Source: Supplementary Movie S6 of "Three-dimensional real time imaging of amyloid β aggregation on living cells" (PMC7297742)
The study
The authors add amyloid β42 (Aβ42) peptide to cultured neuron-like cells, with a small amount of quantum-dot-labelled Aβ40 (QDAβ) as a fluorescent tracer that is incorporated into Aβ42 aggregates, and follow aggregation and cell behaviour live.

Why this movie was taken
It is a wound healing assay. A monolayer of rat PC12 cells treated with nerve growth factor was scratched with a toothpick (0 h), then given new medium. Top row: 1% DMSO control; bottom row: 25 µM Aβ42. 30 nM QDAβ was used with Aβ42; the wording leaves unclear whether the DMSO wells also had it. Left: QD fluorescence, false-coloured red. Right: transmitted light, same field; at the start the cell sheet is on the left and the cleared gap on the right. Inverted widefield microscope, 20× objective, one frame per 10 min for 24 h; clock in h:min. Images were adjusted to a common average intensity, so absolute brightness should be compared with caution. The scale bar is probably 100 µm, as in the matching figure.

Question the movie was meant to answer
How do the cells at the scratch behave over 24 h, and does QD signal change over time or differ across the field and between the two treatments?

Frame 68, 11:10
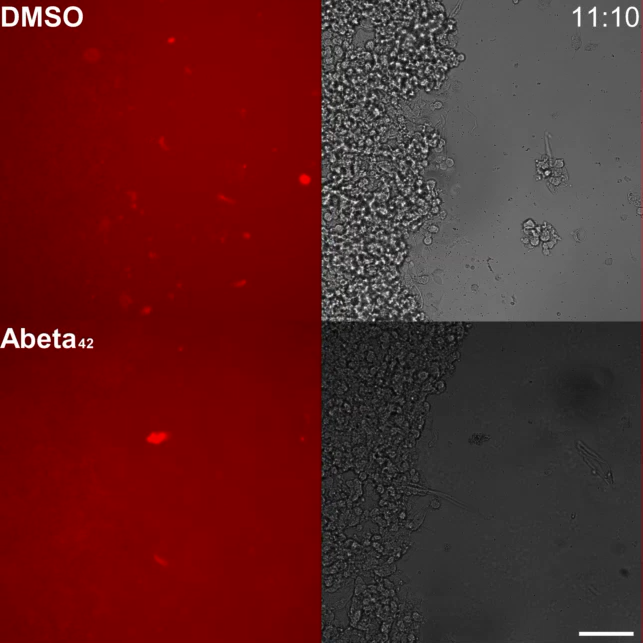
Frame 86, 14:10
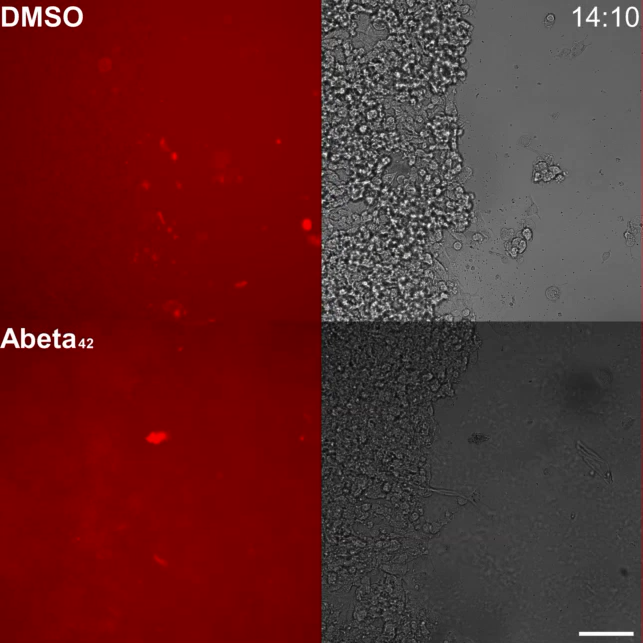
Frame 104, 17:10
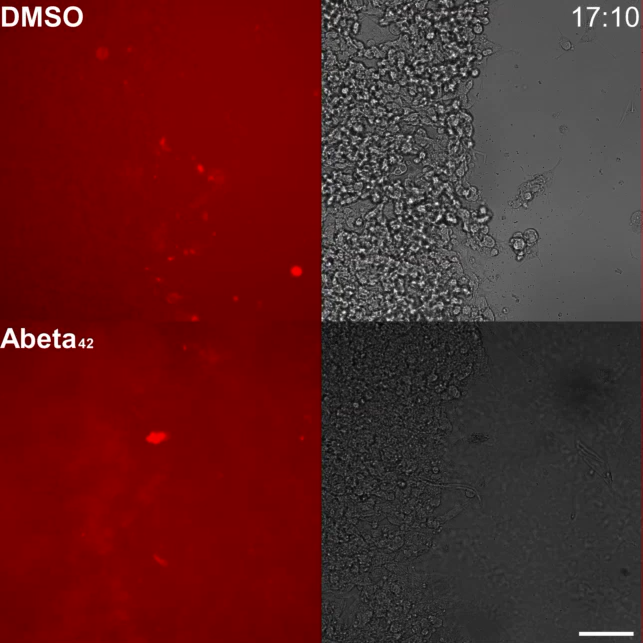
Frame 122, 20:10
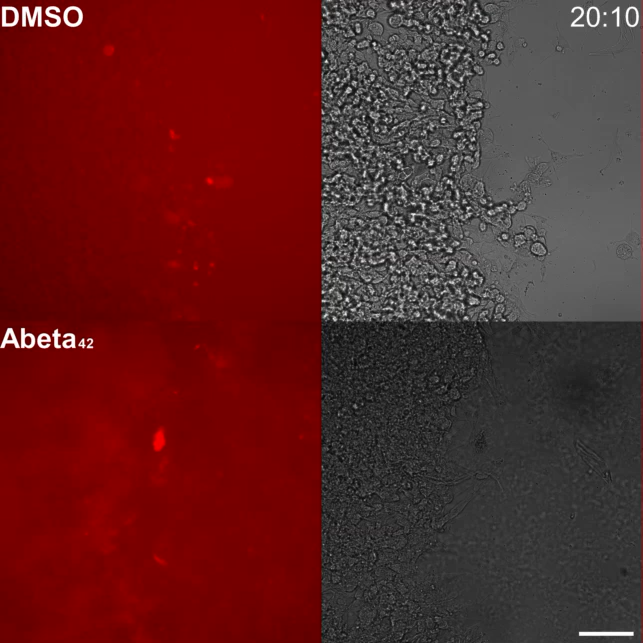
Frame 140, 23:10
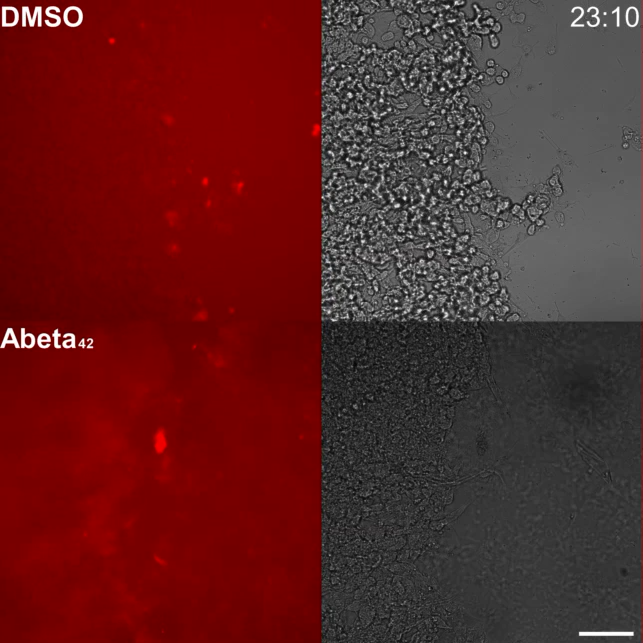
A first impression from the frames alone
A fine granular layer forms on the bare dish only in the Aβ42 well. Seen: the Aβ42 gap is smooth early, becomes finely granular from about 11:00 and is textured across the gap by 17:00. The DMSO gap stays smooth and loses some loose debris. Inference: settled peptide aggregate may coat the substrate. The diffuse QD signal does not rise to match on the open dish, so the layer may carry little tracer or be too thin to detect. The label-free texture would then show material that QD fluorescence under-reports, and cells would be crawling onto a changed surface. Focus drift is a weaker alternative, because a small dark particle in the far Aβ42 gap stays visible.

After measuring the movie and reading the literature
Grainy deposit covers the cleared dish
In the one well given the Alzheimer's peptide, but not in the one solvent well, the cell-free part of the dish became covered after about 10 hours with a grainy, nearly motionless material, probably the peptide aggregate that the same laboratory had already described at the bottom of similar wells.

The observation is right for the wells shown. In the one Aβ42 well, 3 of 3 gap regions turn from smooth to granular; in the one DMSO well, 0 of 3 do. Relative texture rises from about 1% or less to about 5% between roughly 10 h and 24 h, while DMSO stays near 1% or below (images). The grains are real objects: the pattern correlates 0.97 between neighbouring late frames and 0.62 after four hours.

What the grains are made of, and whether they lie on the dish, was not tested. There is no stain, z-stack or QDAβ-only scratch well. Focus change is unlikely as the main cause but not excluded: a fixed dark particle keeps its contrast, yet only 4 of 7 clear specks do, and contrast over the cell sheet halves.

The material is most likely Aβ42 aggregate. In Movie S3, the one other movie where the test was possible, late background texture is twice as strong in the brightest QD quartile as in the dimmest, although automatic block correlations were weak. Movie S8 shows granular aggregate without cells, and QDAβ alone makes none. The same laboratory had already described aggregates on the well bottom, estimated at 15 µm thick at 30 µM.

The claim that the layer carries little tracer is not supported. The red panel mean is held at about 119 throughout, and the authors' method reads pixel spread, not mean. Spread ends twice as high as in the clear DMSO gap, but it rises 3.2-fold against 2.6-fold, so that comparison is weak. Coarse QD change follows coarse texture modestly (rho 0.30 after removing position, outside a shifted null). At grain scale there is no match, so some under-reporting remains possible.

The front advances about half as far with Aβ42 after 8 h (48 against 90 px). One well each and a toxic peptide prevent linking this to a coated surface. Aggregates gluing endothelial cells to the plate and plate-deposited Aβ42 changing neural adhesion are published.

In the source paper the grains are visible in Fig. 5C and absent in Supp. Fig. S4, unmentioned in the passages read, and the closing schematic shows a clean gap. What remains is a caution: the edge-preference claim rests on a normalised QD profile, while transmitted light shows aggregate-like material across the gap. This is an expected deposit of a known kind.

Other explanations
(a) Focus or optical change exposing existing substrate texture, about 6% as the main cause. For: sheet contrast halves; 3 of 7 specks lose contrast. Against: dark particle and 4 of 7 specks stable; DMSO gap never shows it; grains grow over hours. No deliberate focus series exists.
(b) Cell- or serum-derived debris released by Aβ toxicity, about 5%. For: Aβ42 is toxic here. Against: present across the gap, somewhat weaker near the cells than at the far right; cell-free Aβ42 makes granular aggregate.
(c) Tracer alone, about 2%: the DMSO well may have lacked QDAβ, so that well does not exclude it; Supp. Fig. S1 QDAβ-only does.
(d) Display scaling or compression, about 1-2%: absolute texture rises and persists for hours.
Within the aggregate reading, two further questions stay open. Tracer-poor grains: no grain-level match in S6 (for) against S3 co-location and the reported incorporation efficiency similar to unlabelled Aβ42. Dish coating or suspended gel: not separable in one plane; the group's thickness figures differ, ~15-50 µm and about 1000 µm.

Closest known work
Nearest: PMC3753230 (opened), same group. Same: Aβ42 aggregates accumulated at the well bottom at similar peptide and tracer dose, lag then growth, SD as readout. Differs: cell-free 1536-well plate, fluorescence only. Left as new: only the label-free time course in a scratch gap beside cells.
PMC6384891 (opened): QD images adjusted to a common average intensity, SD used.
PMC7139405 (passages opened): aggregate thickness grows over time; QDs bind along fibrils.
PMC8685982 (opened): aggregates anchor endothelial cells to the plate and stop motility; no scratch or label-free measurement.
PMC9775237 (passages opened): plate-deposited or suspended Aβ42 alters neural-cell adhesion and neurites; end-point, pre-made species.
PMC10684545 (not opened, search result only): label-free identification of huntingtin aggregates.

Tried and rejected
Grain-level DIA-red registration in S6: no correlation. Block-wise S3 texture-QD correlation: -0.23 to 0.31. S3 fixed box: noisy, 1.7-8.5%, not monotonic. The S3 quartile comparison that I kept was a second attempt with hand-drawn cell exclusion on the last frames; its pixels are not independent. The early control on the same mask gave the reverse order, 7.4 against 12.0, but cells occupied different places then. Coarse coupling before removing position trends (0.57-0.70) overstated the link. Fold change of red SD rejected as a discriminator because DMSO rose 2.6-fold too. Mean red rejected because of normalisation. Speck tracking as a focus test: only 4 of 7 pass. Searches for this exact label-free measurement found none.

